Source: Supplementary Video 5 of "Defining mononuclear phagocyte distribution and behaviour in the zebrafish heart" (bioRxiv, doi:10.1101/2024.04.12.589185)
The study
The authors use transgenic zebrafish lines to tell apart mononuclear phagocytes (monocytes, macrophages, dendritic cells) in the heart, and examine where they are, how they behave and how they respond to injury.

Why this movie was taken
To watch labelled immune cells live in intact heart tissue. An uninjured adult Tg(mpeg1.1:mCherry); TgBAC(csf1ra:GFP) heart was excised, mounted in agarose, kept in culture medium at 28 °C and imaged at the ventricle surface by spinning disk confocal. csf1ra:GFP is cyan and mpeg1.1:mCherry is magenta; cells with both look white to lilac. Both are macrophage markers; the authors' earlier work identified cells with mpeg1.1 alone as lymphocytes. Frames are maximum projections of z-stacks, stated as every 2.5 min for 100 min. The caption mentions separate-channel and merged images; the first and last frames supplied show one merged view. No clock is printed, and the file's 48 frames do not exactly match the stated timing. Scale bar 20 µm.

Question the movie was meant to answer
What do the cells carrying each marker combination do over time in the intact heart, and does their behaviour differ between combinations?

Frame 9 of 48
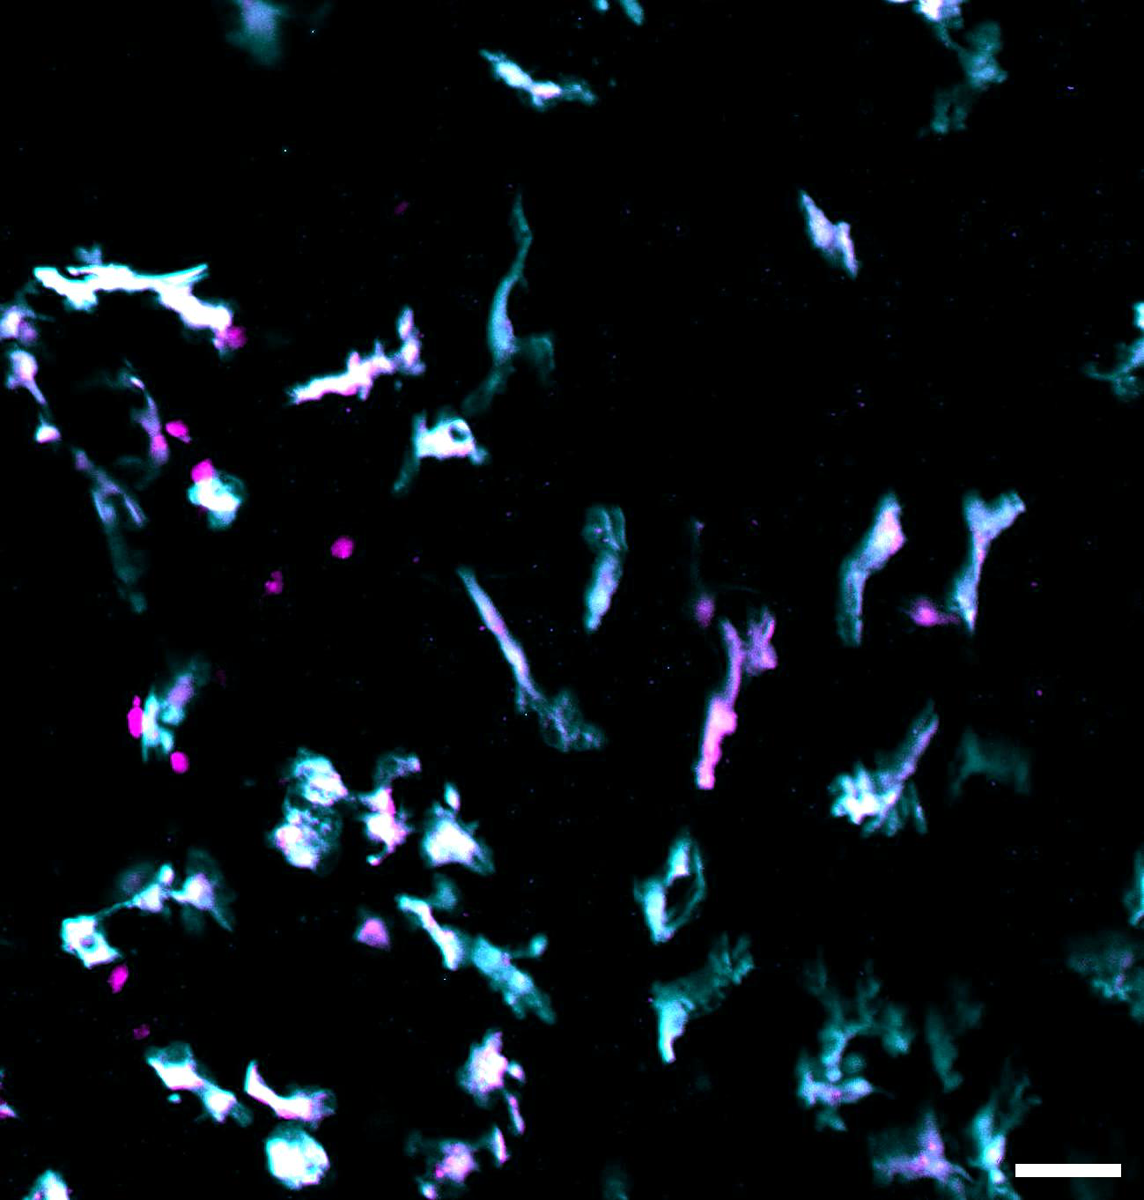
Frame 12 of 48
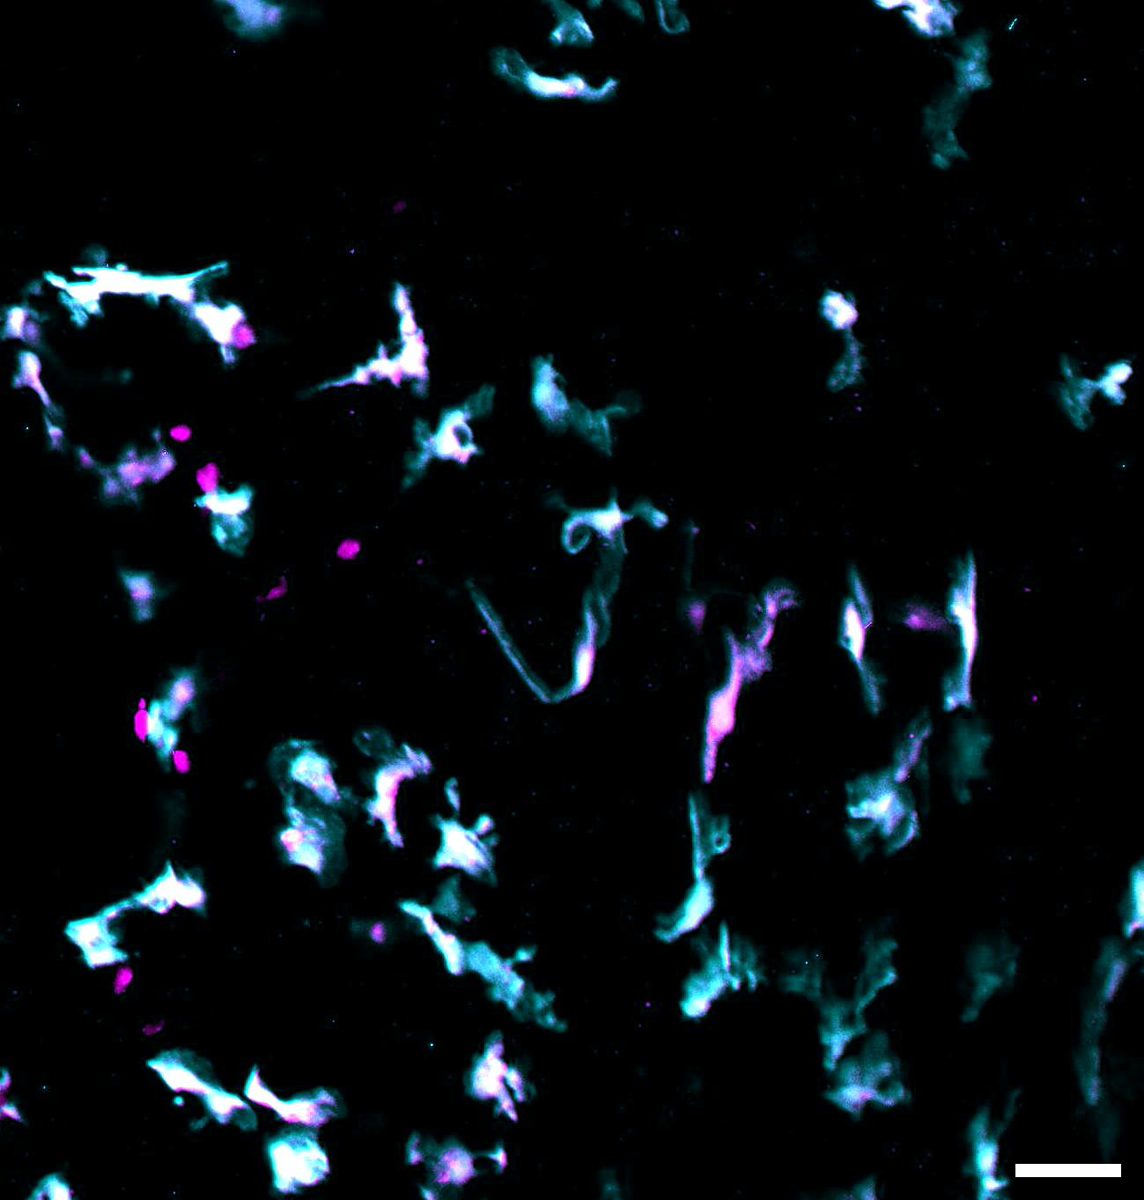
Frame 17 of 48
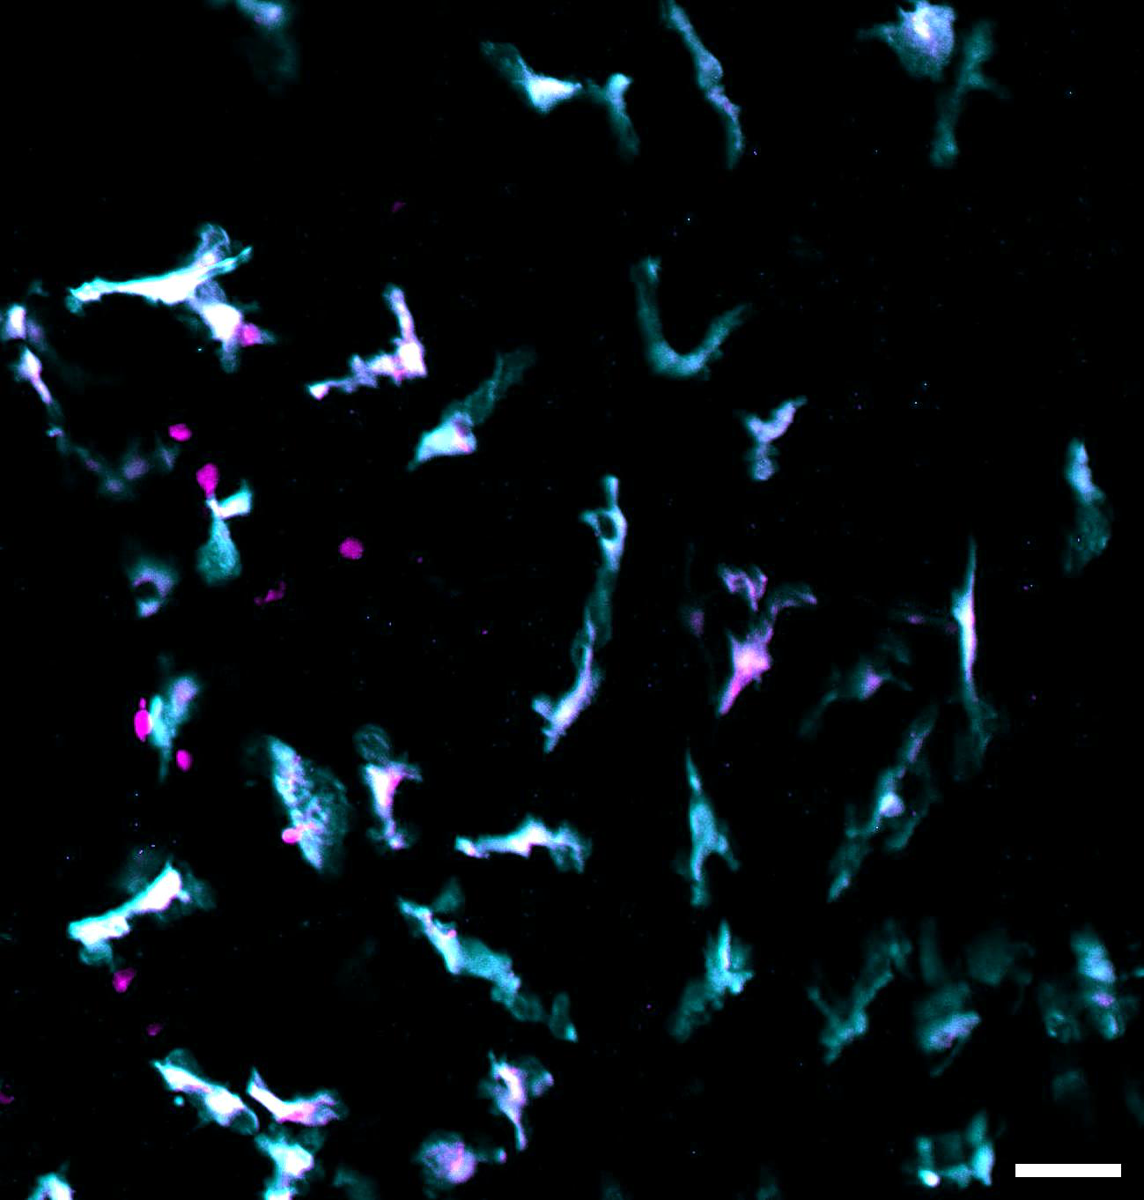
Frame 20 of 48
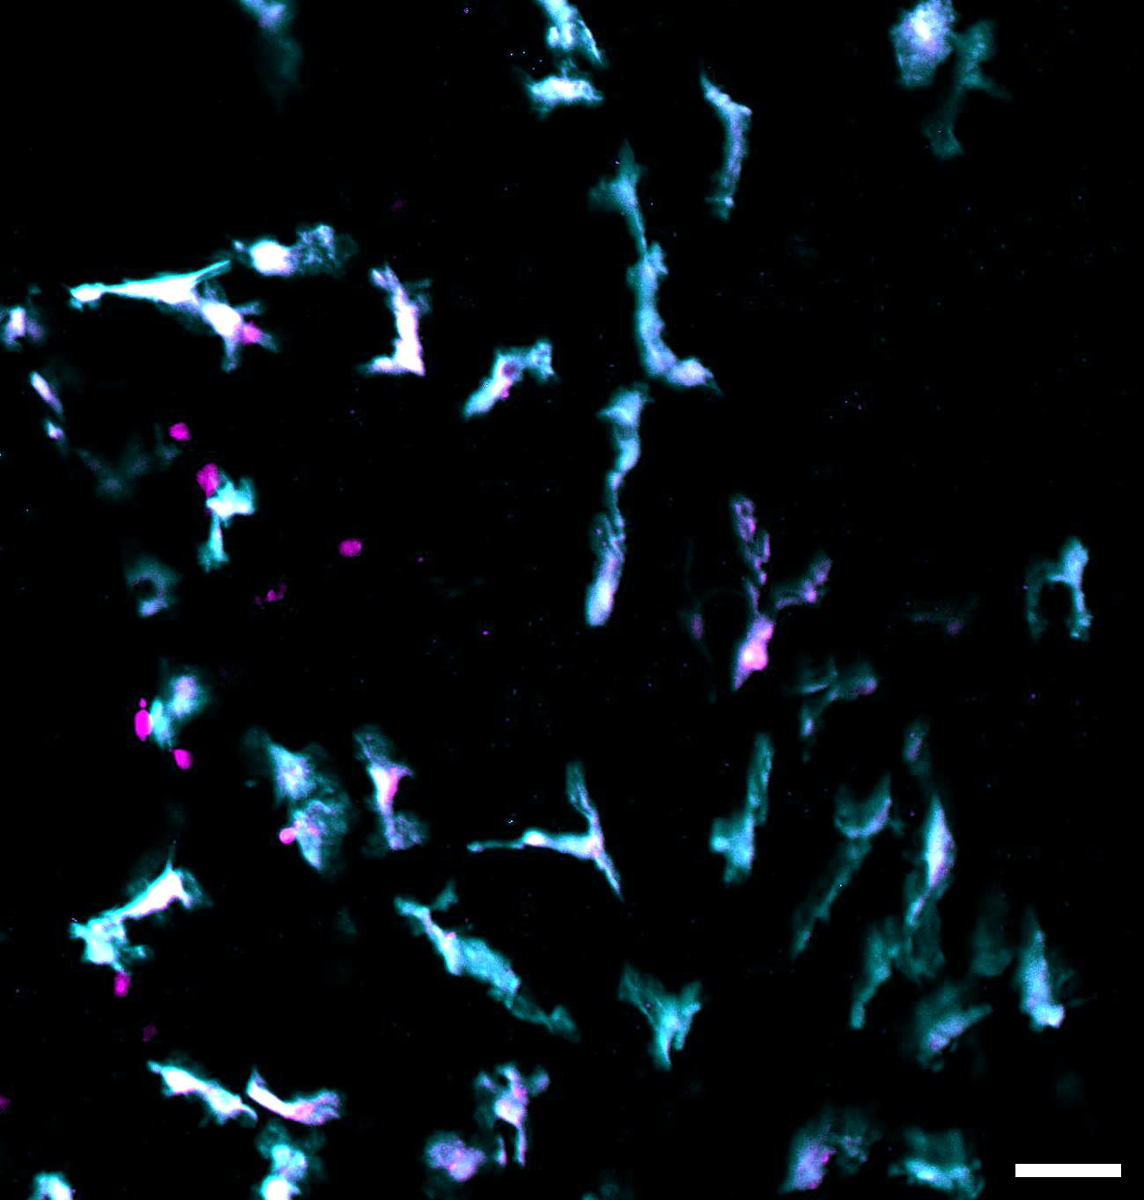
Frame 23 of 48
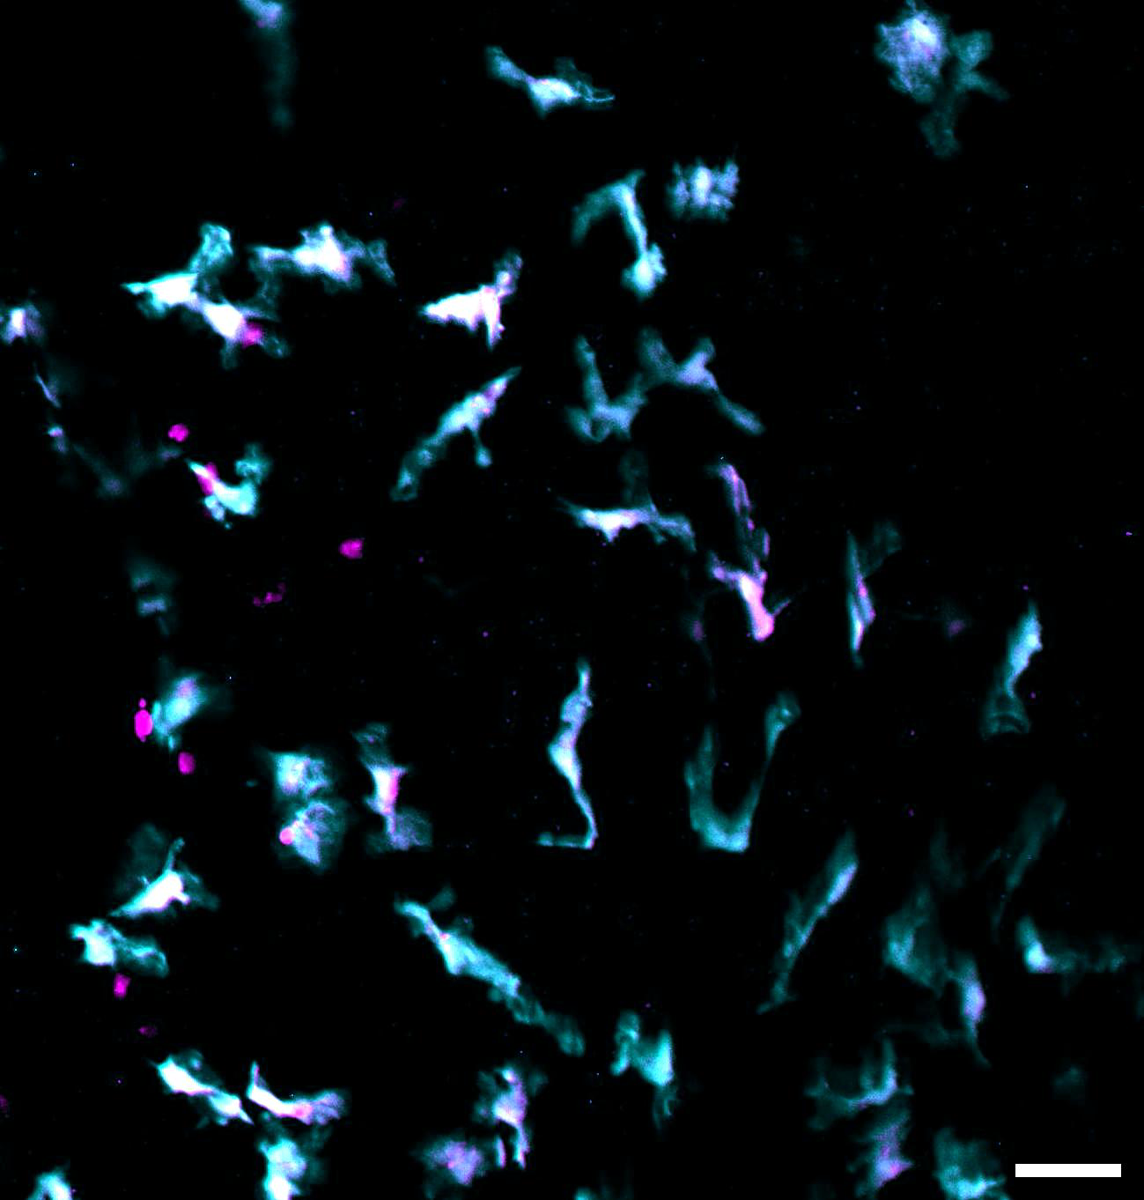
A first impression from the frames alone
Two macrophages in turn form a ring at one site, and the second finally carries a ring away. Seen: a csf1ra-rich macrophage closes two prongs round a gap early in the film. At about frames 30-37 a macrophage makes a thick-rimmed ring about 5 µm wide at nearly the same place. After it streams away, a different macrophage with more mCherry rims a hole there (39-40), then moves off with a faint ring at its trailing tip until the end. Inference: a private vacuole should not recur at one place in two hosts, and a fixed fibre should not leave with a cell. An unlabelled object that is wrapped, released and finally dragged off fits both. Two unrelated events (fixed obstacle first, vacuole or looped tail later) remain possible. Handover of cargo between resident cardiac macrophages would be notable.

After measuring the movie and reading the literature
Two heart macrophages may handle one unseen object
Once in one living zebrafish heart, a macrophage formed a ring about 5 micrometres wide and left without it, a second macrophage formed a similar ring within about 3 micrometres of that place about 5 minutes later, and then moved off with a ring at its tail; whether there was an object inside is untested.

This rests on one sequence in one heart, and the deciding tests are missing: a closed shell in z and a label for the object cannot be had from merged projections, and the rate at which rings reappear under a new cell at other vacated ring sites was not measured.

What is seen is clear. The field hardly drifts before the last frame. From frame 30 a csf1ra-rich macrophage (B) shows a smooth ring, in 6 of 8 frames to 37, about 5-6 µm across. By 38 it has streamed away, and in 2 of 2 frames where it is still separable it shows no ring. A redder macrophage (C; red/green 0.36-0.53 against 0.20-0.27) is visible at the same time and shows no comparable ring in 5 of 5 approach frames. In 39 it has a ring at (682,888), 6-12 px from B's in 31-36. A thin tail ring then travels with C for 8 frames, about 24 µm, though weakly closed in 3 of the 8.

One unlabelled object, wrapped and left by B and then towed by C, joins these facts. I give it about 42%. That an object exists, that it is the same one and that it was taken up are all untested.

Several measurements go against it. B's last ring lies 16 px (3 µm) above C's first. B's ring is missing in 33 and 35, and its lumen is not dark. Similar ring fits occur at 106 of 1200 random covered points, and the centre/rim ratios in ring frames are not rare. Another cell carries its own ring. So two unrelated vacuoles or loops stay at about a third. A fixed obstacle followed by a tail loop stays at about a fifth: cells cover the site without a hole in 45-46, but those ratios are also ordinary and a cell at another depth would look the same. The gap round host A early in the film is larger and angular and is not counted.

The source paper prints C's ring in Fig. 6C at 01:40:00 without comment; the supplement adds only the caption. The nearest paper opened shows dying cells passed from Müller glia to microglia, and between Müller glia, in zebrafish retina. In spinal cord, other microglia inspected without interfering. What would be new is the pair of cardiac macrophages, if the object is real. The original z-stacks, annexin V and a membrane dye at faster intervals would decide.

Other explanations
(1) Two unrelated rings (private vacuoles or looped processes), about 33%. For: 8.8% of covered points fit a ring; another cell carries one in frames 12-15; the 3 µm offset. Against: size and timing agree, C has no visible ring before and B none just after. A vacuole could also go out of view in projection.
(2) A fixed unlabelled obstacle, then a tail loop on C, about 20%. For: B's rings stayed within about 21 px over 8 frames; cells skirted the place early. Against: no hole in 2 of 2 later covered frames (45-46), weak because a cell at another depth would look the same.
(3) Projection overlap or compression, about 5%. For: maximum projection. Against: smooth rims in several frames, drift under 1 px.
The host's nucleus is unlikely: soluble GFP normally fills it (established knowledge), and the tail ring lies beyond the cell body.

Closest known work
Nearest: PMC10820749 (opened): in zebrafish retina labelled dying cells pass from Müller glia to microglia and between Müller glia. Same: cargo passes between phagocytes in live zebrafish. Differs: labelled cargo, developing retina, not macrophage to macrophage. Left as new, if real: two cardiac macrophages in an uninjured adult heart.
PMC4553390 (opened): zebrafish microglia form phagosome-like structures; other microglia inspect the site but do not interfere. Similar cup; opposite as to a second host.
PMC9302974 (opened, abstract-level passages): Cryptococcus passes between macrophages by expulsion and re-uptake; fungus-driven.
PMC6746390 (not opened; abstract): conidia pass from neutrophils to macrophages in zebrafish.
PMC13245898 (opened): ex vivo adult zebrafish heart; phagocytic-like behaviours after injury; no handover in the passages read.
PMC7262594 and PMC7612538 (opened by keyword): Drosophila efferocytosis; no handover passage returned.

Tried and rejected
First ring detector: found 3 of B's 6 visible rings and none of C's, so its 1.8% null was set aside. Second fit: found 5 of B's 6 and C's in frame 39, but missed 40; its frame 1 and 7 hits are gaps between processes. It also finds nothing in 45-46, which counts little given its misses. Fits failed in 30, 33 and 35. Fixed-centre ratios fail when the ring shifts (37 and 40 read 2.3 and 1.6). Host A's low ratios were not used: its cover was partial in most frames. A recurrence test found rings recur at the same active-side place in 38% of covered cases one frame later and 27% at two frames, but it does not separate the same host from a new one, so it neither supports nor excludes handover. Ten literature searches found no cardiac macrophage handover; the search covers titles and abstracts only.

